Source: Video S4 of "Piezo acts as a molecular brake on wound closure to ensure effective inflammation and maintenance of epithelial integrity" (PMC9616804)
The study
The authors use a laser to wound the ventral epidermis of living stage 15 Drosophila embryos, follow repair by confocal imaging, and test what Piezo, a mechanosensitive cation channel involved in calcium influx, does in it.

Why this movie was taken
It compares macrophages around a wound in two genotypes. Left panel: control embryo; right panel: Piezo-/- (Piezo knockout) embryo, both seen from the ventral side. Gray is Nrg (neuroglian), a GFP protein trap in a septate junction component that outlines epidermal cells. Green is Srp-Moe-Cherry, which labels macrophages (shown in false colour). The magenta asterisk marks the wound site. The printed clock (h:min:s) runs from -00:00:30, just before wounding, to 01:29:00 after it, about 30 s per frame over 180 frames. Scale bars 20 µm.

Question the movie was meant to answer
How do macrophages behave after an epidermal wound, where do they go and when, and is this the same or different in control and Piezo-/- embryos?

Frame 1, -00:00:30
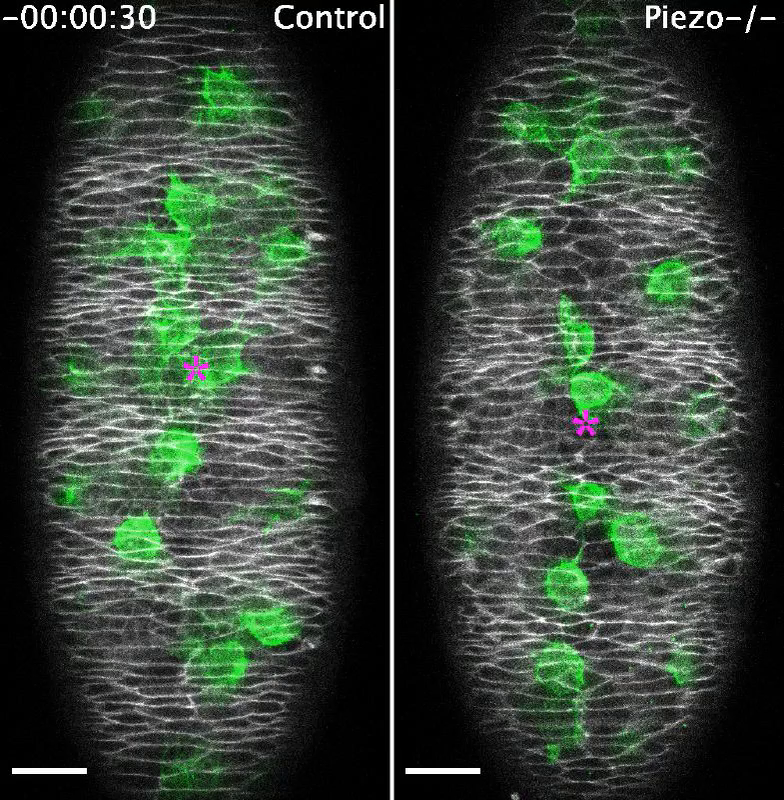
The embryo's ventral epidermis is an intact single-layered barrier overlying a thin, fluid-filled space patrolled by macrophages (hemocytes). Nrg at the septate junctions outlines unbroken cells, mostly stretched across the body axis, in alternating bands of narrow and broader cells that probably reflect segmental patterning. Srp-Moe-Cherry reports macrophage F-actin through moesin's actin-binding domain, so it shows cell bodies and protrusions together.

By this stage, macrophages have normally migrated from the head, spread along the ventral midline and begun moving sideways, engulfing dying cells on the way. Both embryos fit that pattern: roughly a dozen macrophages lie mainly near the midline, with a few more lateral. The Piezo knockout therefore still has macrophages that reached the ventral side. Several control cells are broad and ragged, with flat protrusions, while many mutant cells look compact, but one pre-wound frame cannot make that a genotype effect.

In other work, wounded epidermis raises calcium, which activates the oxidase Duox to make hydrogen peroxide, which helps draw macrophages in. If Piezo contributes to that calcium, or to macrophage mechanosensing, recruitment could change. Macrophages already sit at or beside both intended wound sites, so early contact alone will not prove recruitment.

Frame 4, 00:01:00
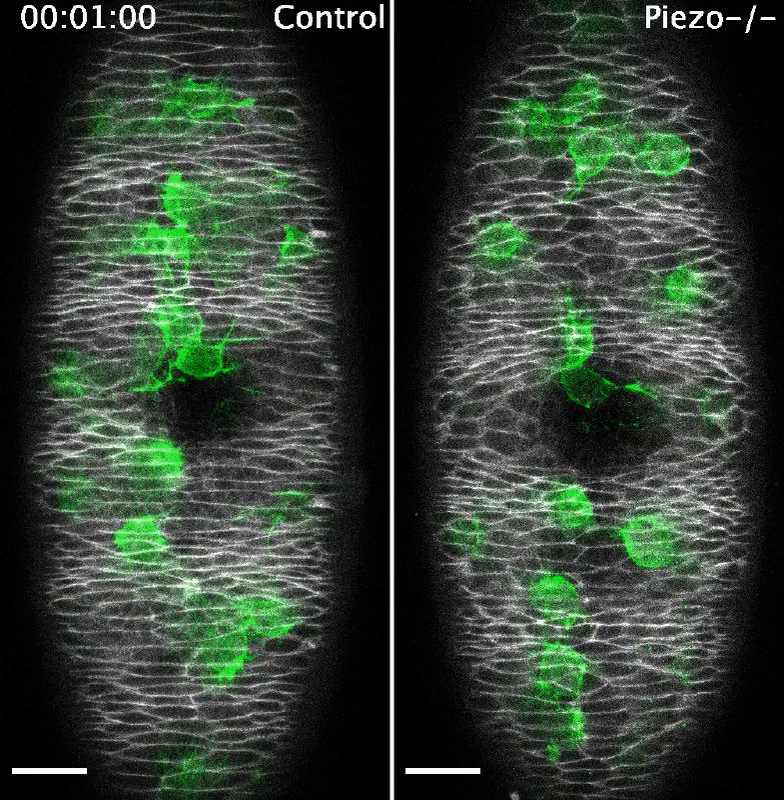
The laser has broken the epidermal barrier in both embryos, and the tissue is in its first, mechanical phase. Nrg outlines vanish at both wound sites by clock 00:00:00, and the gap widens over the next minute, probably because the surrounding stretched cells recoil and damaged cells collapse; some bleaching may add to the signal loss. The mutant gap is larger at this moment, about 1,160 against 650 µm², but that could reflect wound dose.

Only the macrophages already at the wound change markedly. In the control, the broad, flat cell pulls in to a compact body at the anterior margin, with thin spikes and signal remnants left in the gap. These may be retraction fibres or pieces of damaged cell. In Piezo-/-, the adjacent macrophage does not crawl: it stays in place while its Srp-Moe-Cherry falls by about two thirds within a minute, leaving a thread along the margin. Its anterior neighbour stays bright, so this is not bleaching; the cell has probably been ruptured by the laser, and it says nothing about how macrophages respond without Piezo.

The nearest posterior macrophages shift slightly sideways or away, not inward, so recruitment has not visibly begun.

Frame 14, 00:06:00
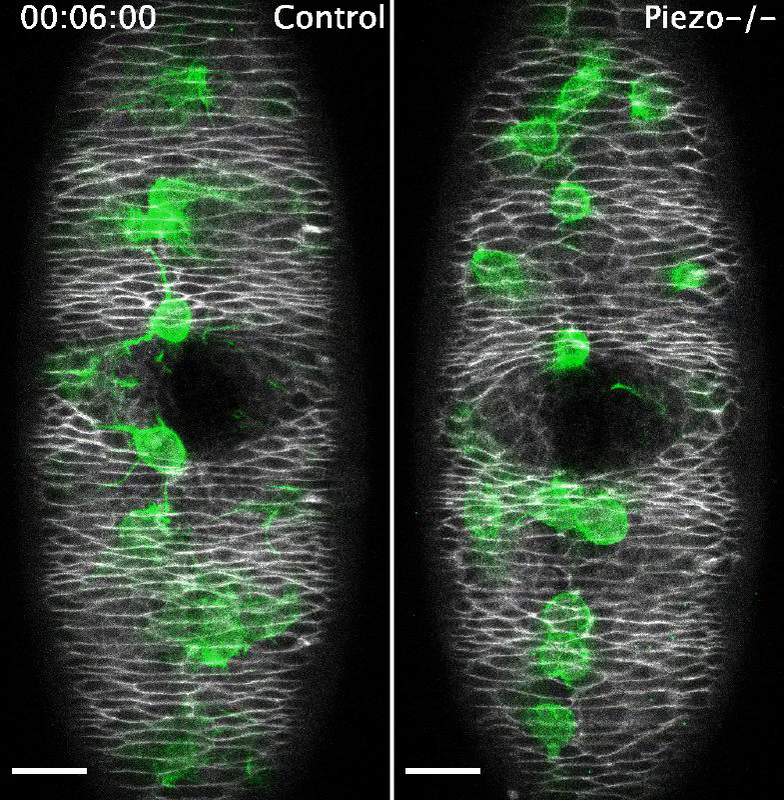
Recruitment is now starting in both embryos while the wound still widens: Nrg outlines fade around each gap and neighbouring cells bow away, in keeping with recoil and spreading damage. The two gaps now look similar in size, weakening the earlier hint of a larger mutant wound.

In the control, the nearest posterior macrophage tightens and reaches the margin with long protrusions, and a lateral macrophage extends toward the wound. In Piezo-/-, a posterior-lateral macrophage travels roughly 14 µm toward the midline, joining a neighbour just behind the wound, and an anterior one advances a similar distance. Another anterior macrophage moves away, so the response is selective, perhaps reflecting distance from a spreading cue such as hydrogen peroxide. Macrophages can therefore begin approaching without Piezo.

The macrophages caught at both wounds disappear. The mutant's fades out by 00:02:00, leaving a static thread, and the control's compact marginal cell dims in place and is gone by about 00:03:00, though its anterior neighbour may have taken up some of it. Both were probably destroyed by the laser. In each embryo, the anterior neighbour survives and rounds up at the margin.

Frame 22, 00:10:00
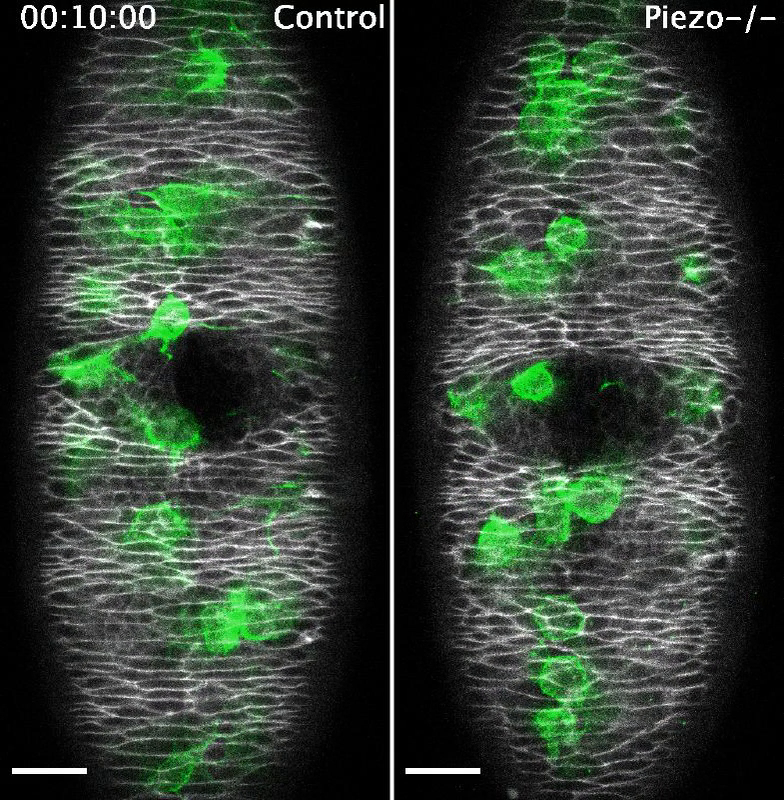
Macrophage recruitment is now under way in both embryos, while the wounds have stopped widening: the bowed cells around each gap barely shift, so recoil has probably balanced against tissue resistance. Neither gap is clearly closing.

In Piezo-/-, the anterior marginal macrophage leaves the edge and moves obliquely about 13 µm into the damaged zone, roughly 3 µm/min, with small protrusions. This looks like active crawling, so entry does not require Piezo. Macrophage signal also strengthens at both lateral wound corners, and an anterior midline cell advances about 9 µm. Behind the wound, one cell edges closer, but the posterior-lateral one drifts several micrometres away, so the response remains uneven.

In the control, the posterior marginal macrophage withdraws its long processes and spreads over the damaged zone, perhaps to engulf debris. The lateral cell gathers into a brighter body beside the wound, while the anterior marginal cell holds position and probes inward. The control's responders thus mostly reshape where they are, whereas the mutant's travel farther, perhaps because they started differently.

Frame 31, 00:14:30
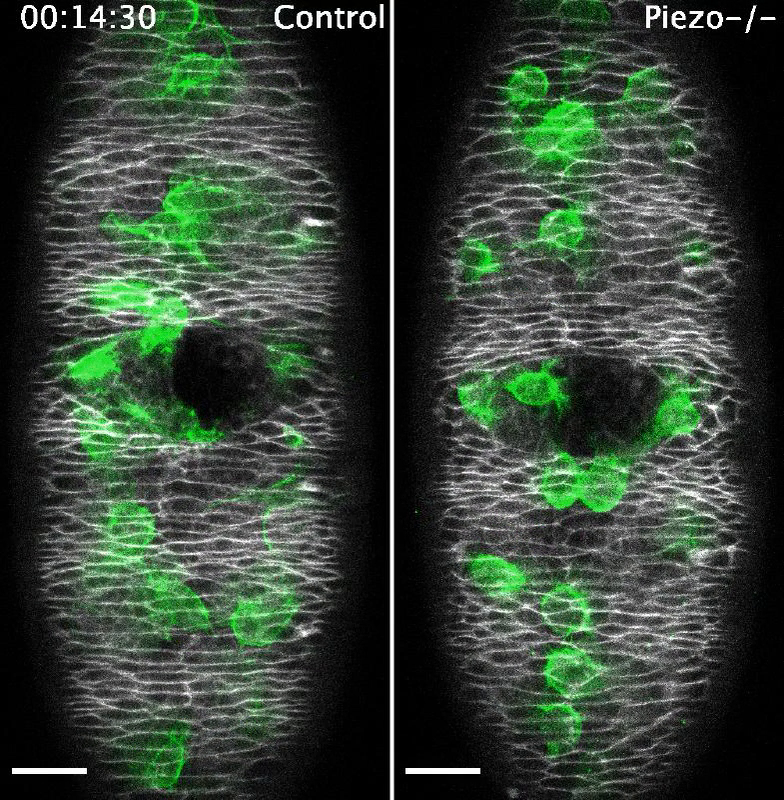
Macrophages are now gathering around both wounds, with about five touching or bordering each damaged zone, while neither gap clearly closes.

In Piezo-/-, a posterior macrophage first stretches a thin process to the wound margin, then within the last minute pulls up its rear by several micrometres and settles beside its neighbour. That is the usual crawling sequence, protrusion then probably myosin-driven rear retraction, so it works without Piezo. Macrophages at both lateral corners move inward and sharpen into distinct cells, one spreading along the posterior margin. The macrophage already inside hardly advances but sends spikes toward the wound centre, perhaps exploring debris. The leftover thread disappears, with no macrophage seen taking it up.

In the control, an anterior-lateral macrophage draws up against the marginal one, which broadens into the wound, while the posterior marginal cell flattens along the edge.

More distant posterior macrophages in both embryos move sideways or away, supporting a short-range cue.

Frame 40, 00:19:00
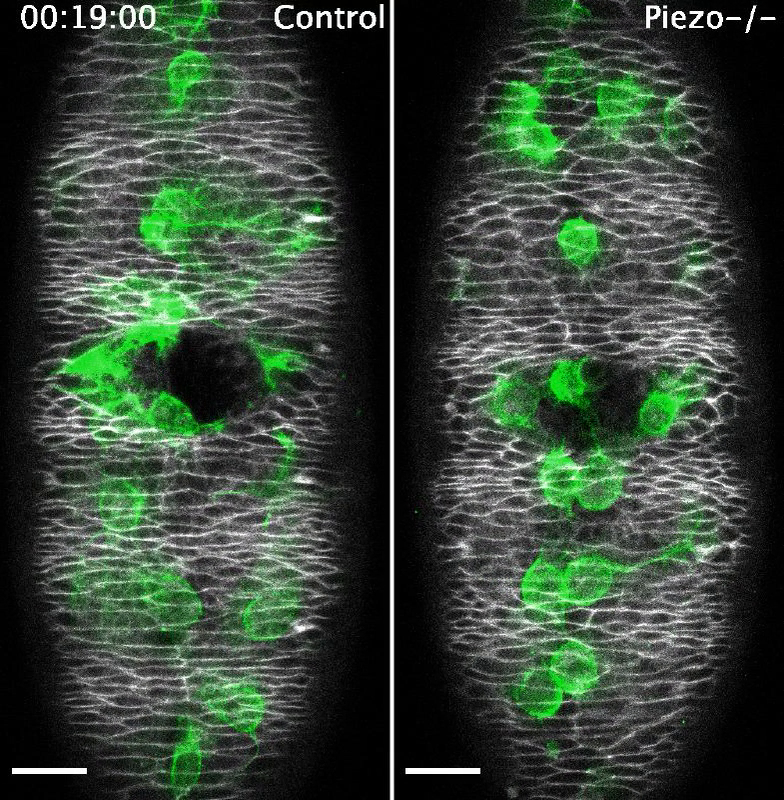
Macrophages at both wounds are now moving onto the damaged area, and in Piezo-/- a second tier from farther back is starting to approach.

In the mutant, the macrophage already inside crawls about 9 µm along the anterior side toward the midline, trailing or sending a thin process across the gap toward the posterior pair. The two lateral macrophages close in by about 6-9 µm, while the posterior pair holds at the margin. Farther back, a midline cell advances roughly 8 µm, leaving a long process to one side, and another advances about 10 µm. This weakens my short-range reading: the cue may simply reach distant cells later, although routine patrolling could also explain it.

In the control, the lateral and anterior marginal macrophages broaden into an almost continuous sheet, the posterior marginal one forms a rounder body, and a branched cell sharpens at the opposite corner. Broad spreading suits debris uptake, but engulfment is not visible. The posterior macrophage beyond the margin advances about 6 µm.

Epidermal closure has begun in both embryos, faster in Piezo-/-: the Nrg margin encloses about a third less than at its widest there, and about a fifth to a quarter less in the control.

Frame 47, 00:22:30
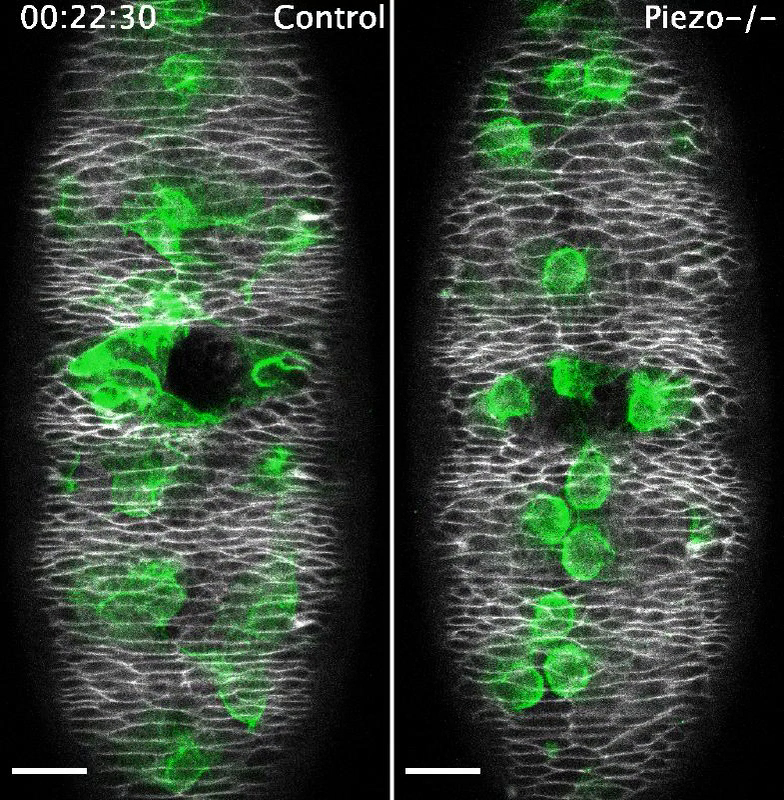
In Piezo-/-, macrophages are being recruited and dispersed at once. The anterior midline macrophage crawls steadily toward the wound, about 8 µm at a little over 2 µm/min, staying compact. Behind the wound, one of the touching pair holds at the margin while its partner backs off about 12 µm. The second-tier pair also splits: one advances about 7 µm after losing its long lateral process, while the other retreats to the rearmost group. That reversal weakens my earlier idea of a coordinated second wave. Embryonic macrophages are known to repel on contact, and this may be competing with the wound cue here. At one lateral corner, macrophages merge into a brighter, ragged-edged mass.

In the control, responders flatten further over the damaged zone, and the opposite-corner cell folds a bright, curved actin edge, perhaps a ruffle or phagocytic cup. Anterior macrophages also send processes woundward.

The mutant epidermis draws in quickly, leaving just over half of the wound's largest area, while about 70% remains open in the control.

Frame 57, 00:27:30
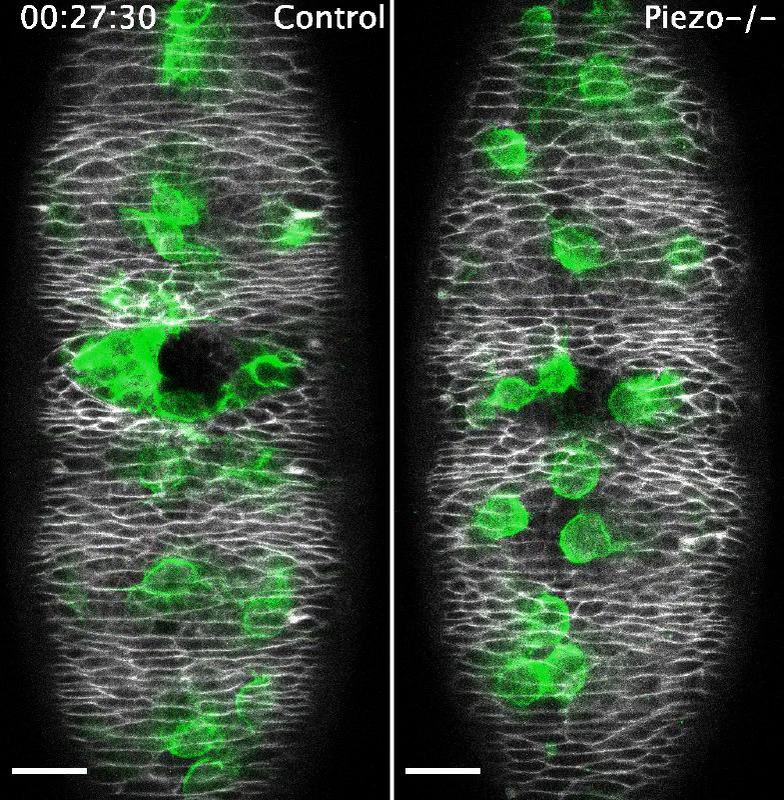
Macrophages already at the wound are consolidating over it in both embryos, while those outside it in Piezo-/- mostly disperse. The anterior midline macrophage stalls, extends a process away from the wound, then follows it about 7 µm backward, so its approach is not sustained. Behind the wound, one macrophage crawls about 12 µm sideways from its former neighbours. This fits contact repulsion, though a weak or fading cue could also let cells wander.

Inside the mutant wound, one lateral macrophage stretches between its neighbour and a long outer tail, then pulls the tail in, so rear retraction still works. The opposite mass spreads inward about 5 µm.

In the control, the sheet fills in around dark round spaces, perhaps phagosomes, and macrophages nearly encircle the bare gap. The curved actin edge persists, making a brief ruffle less likely. A posterior macrophage compacts and moves about 10 µm toward the midline and wound.

The epidermis keeps closing, and the genotypes diverge: about 40% of the largest wound area remains in Piezo-/-, against about 65% in the control.

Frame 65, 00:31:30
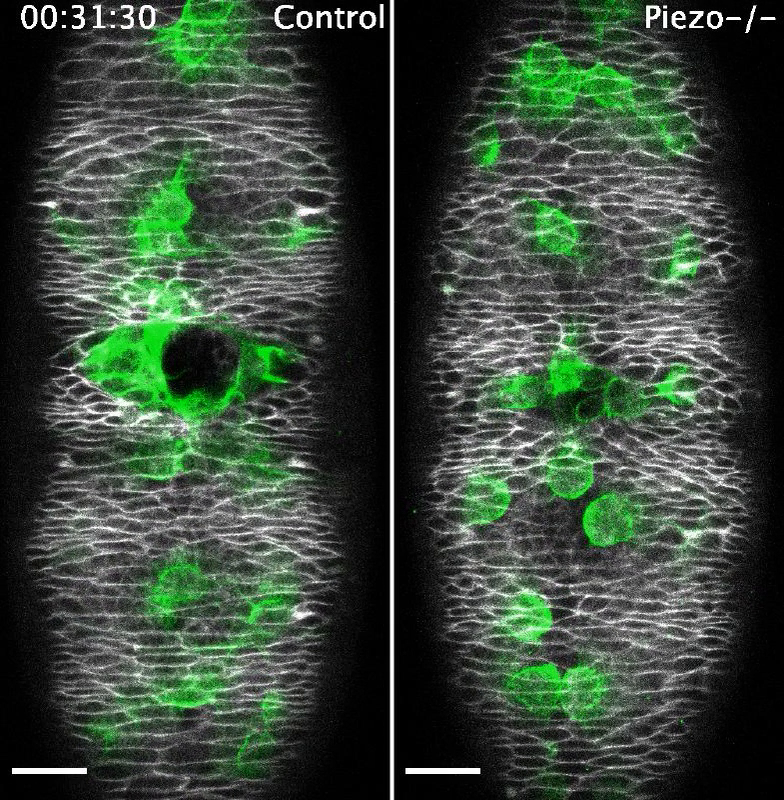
Macrophages now spread across the remaining bare centre in Piezo-/- and seal around it in the control, a shift from arriving to covering and probably clearing debris. In the mutant, the lateral mass resolves into a bright, ragged outer part and a thin, flat front that advances to meet the central macrophage. From about 00:29:00, faint actin-rimmed rings appear there, perhaps phagosomes or the edges of thin lamellae, so spreading over damage does not need Piezo. In the control, macrophages now form a smoother, nearly complete rim around the gap, while an anterior macrophage extends a process away from the wound.

Outside the mutant wound, two anterior macrophages become linked by a thin process; then the lateral one shrinks away sideways while the midline one moves about 8 µm farther from the wound. Only the lateral cell's retreat resembles contact repulsion. Behind the wound, the two flanking cells move 6-8 µm forward and outward, and the rearmost trio separates.

The mutant's macrophages are also losing room, because converging epidermis leaves little more than a quarter of the largest wound area; the control keeps about 60%.

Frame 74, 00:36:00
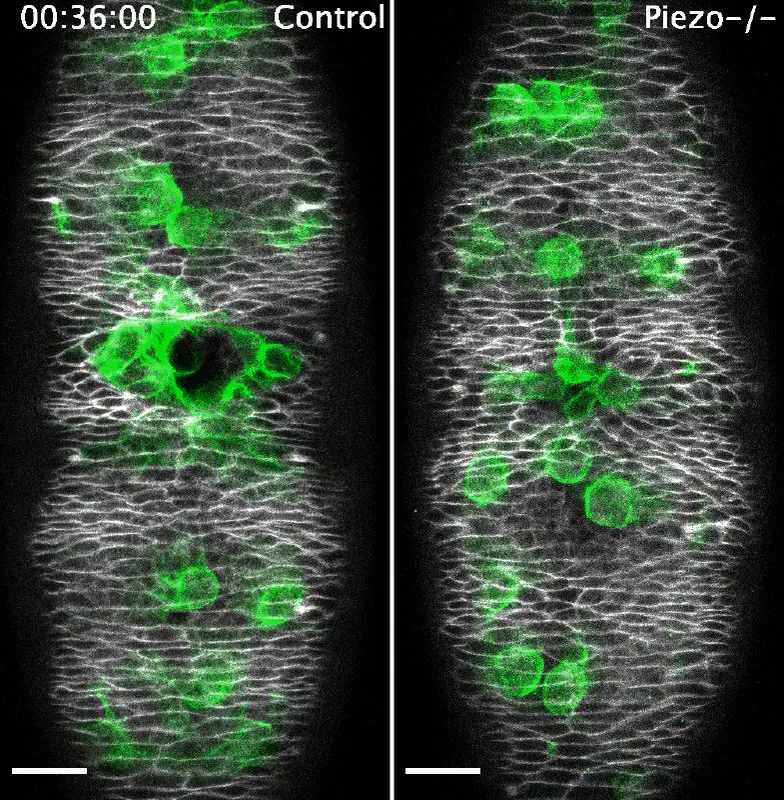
In Piezo-/-, macrophages are drawn toward the wound again, and those on it keep rearranging. The anterior midline cell reverses its retreat, crawling about 7 µm woundward at nearly 2 µm/min. From about 00:33:00 a thin midline process seems to bridge it to the wound macrophage, so contact does not repel it here. A lateral neighbour moves about 6 µm inward and another appears opposite. Behind the wound, all three macrophages shift about 5 µm forward, but the rearmost cells shift too, so passive displacement could contribute. The ragged mass at one wound corner shrinks to a remnant as Nrg outlines fill its place; it probably moved out of the focal plane as the epidermis closed there.

In the control, macrophage processes extend into the gap, and an actin-rimmed compartment about 8 µm across forms, with another at the opposite corner. These could be large phagosomes or lamellae curving around open space. The anterior pair separates, the rear cell moving slightly woundward. The bare centre shrinks mainly through macrophage spreading, while the epidermal margin, enclosing a little under 60% of its largest area, creeps in more slowly.

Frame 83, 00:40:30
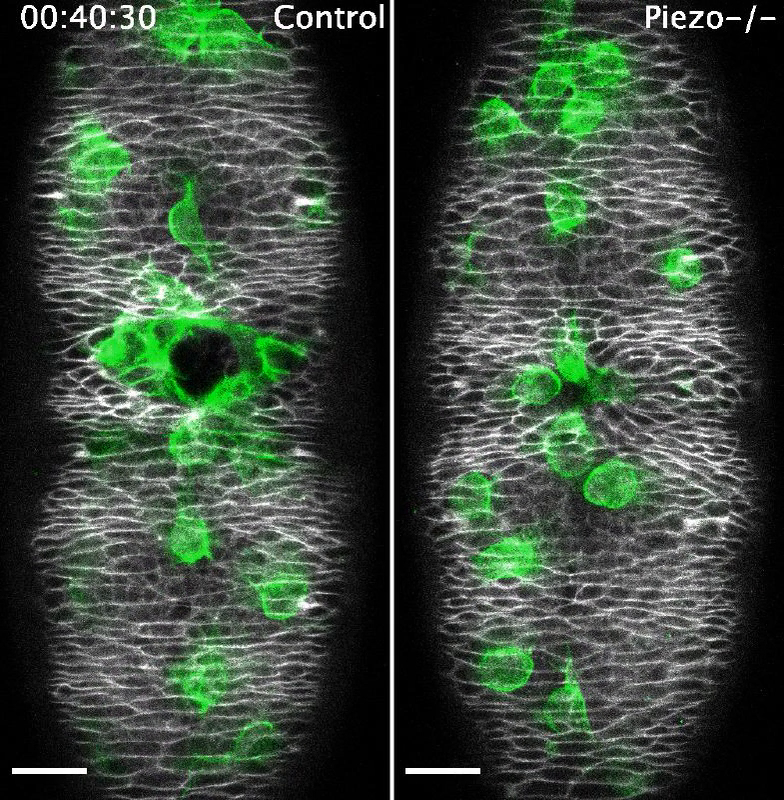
Wound-directed migration is now clearest in the control, where the posterior midline macrophage polarizes into a teardrop pointing at the wound by about 00:38:30. It travels about 13 µm toward the wound at roughly 3 µm/min, probably by leading-edge actin assembly and rear contraction. Anteriorly, the separated pair behaves oppositely: one retreats about 17 µm, as in contact repulsion, while its partner stretches a process woundward without moving its body.

In Piezo-/-, the anterior midline macrophage extends away and follows about 13 µm, so its last approach was also temporary. Behind the wound, the nearest macrophage spreads forward to the margin and a more distant one advances about 8 µm, but a lateral one drifts away. On the wound, a blurred lateral macrophage becomes compact.

The control's large actin-rimmed compartment thins to a crescent and opens into the gap, favouring a curved lamella over a phagosome. Macrophages leave a bare centre about 16 µm across there, inside an epidermal wound still roughly 55 by 22 µm. The mutant's wound has drawn in to about 20 by 12 µm, with Nrg outlines converging on it.

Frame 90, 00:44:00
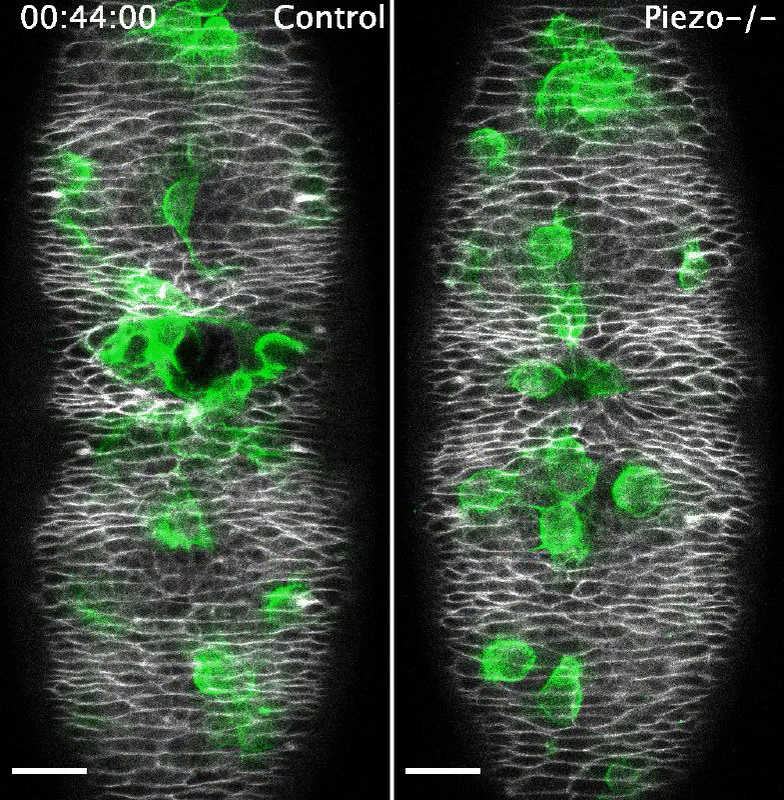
In Piezo-/-, macrophages begin leaving the wound edge as the epidermis draws in. The anterior wound macrophage backs off about 10 µm, drawing out a thin process that stays in the gap and then fades, while the two lateral macrophages nearly meet across what remains. With Nrg outlines converging there, it may be losing its space rather than its cue. The anterior midline cell meanwhile reverses again, crawling about 10 µm woundward. Behind the wound, a distant macrophage travels fastest, about 15-17 µm at 4-5 µm/min, so fast crawling does not require Piezo. It stops, spiky, against the posterior midline cell, which has withdrawn several micrometres from the margin; a neighbour then separates outward, as contact repulsion would predict.

In the control, macrophages still occupy the wound, but their rim breaks: the opposite-corner compartment opens into a hook, favouring a curved lamella over a phagosome there too. The posterior macrophage loses its teardrop, broadens and advances only about 4 µm. The epidermis draws in slowly around them, leaving about half of the largest wound area.

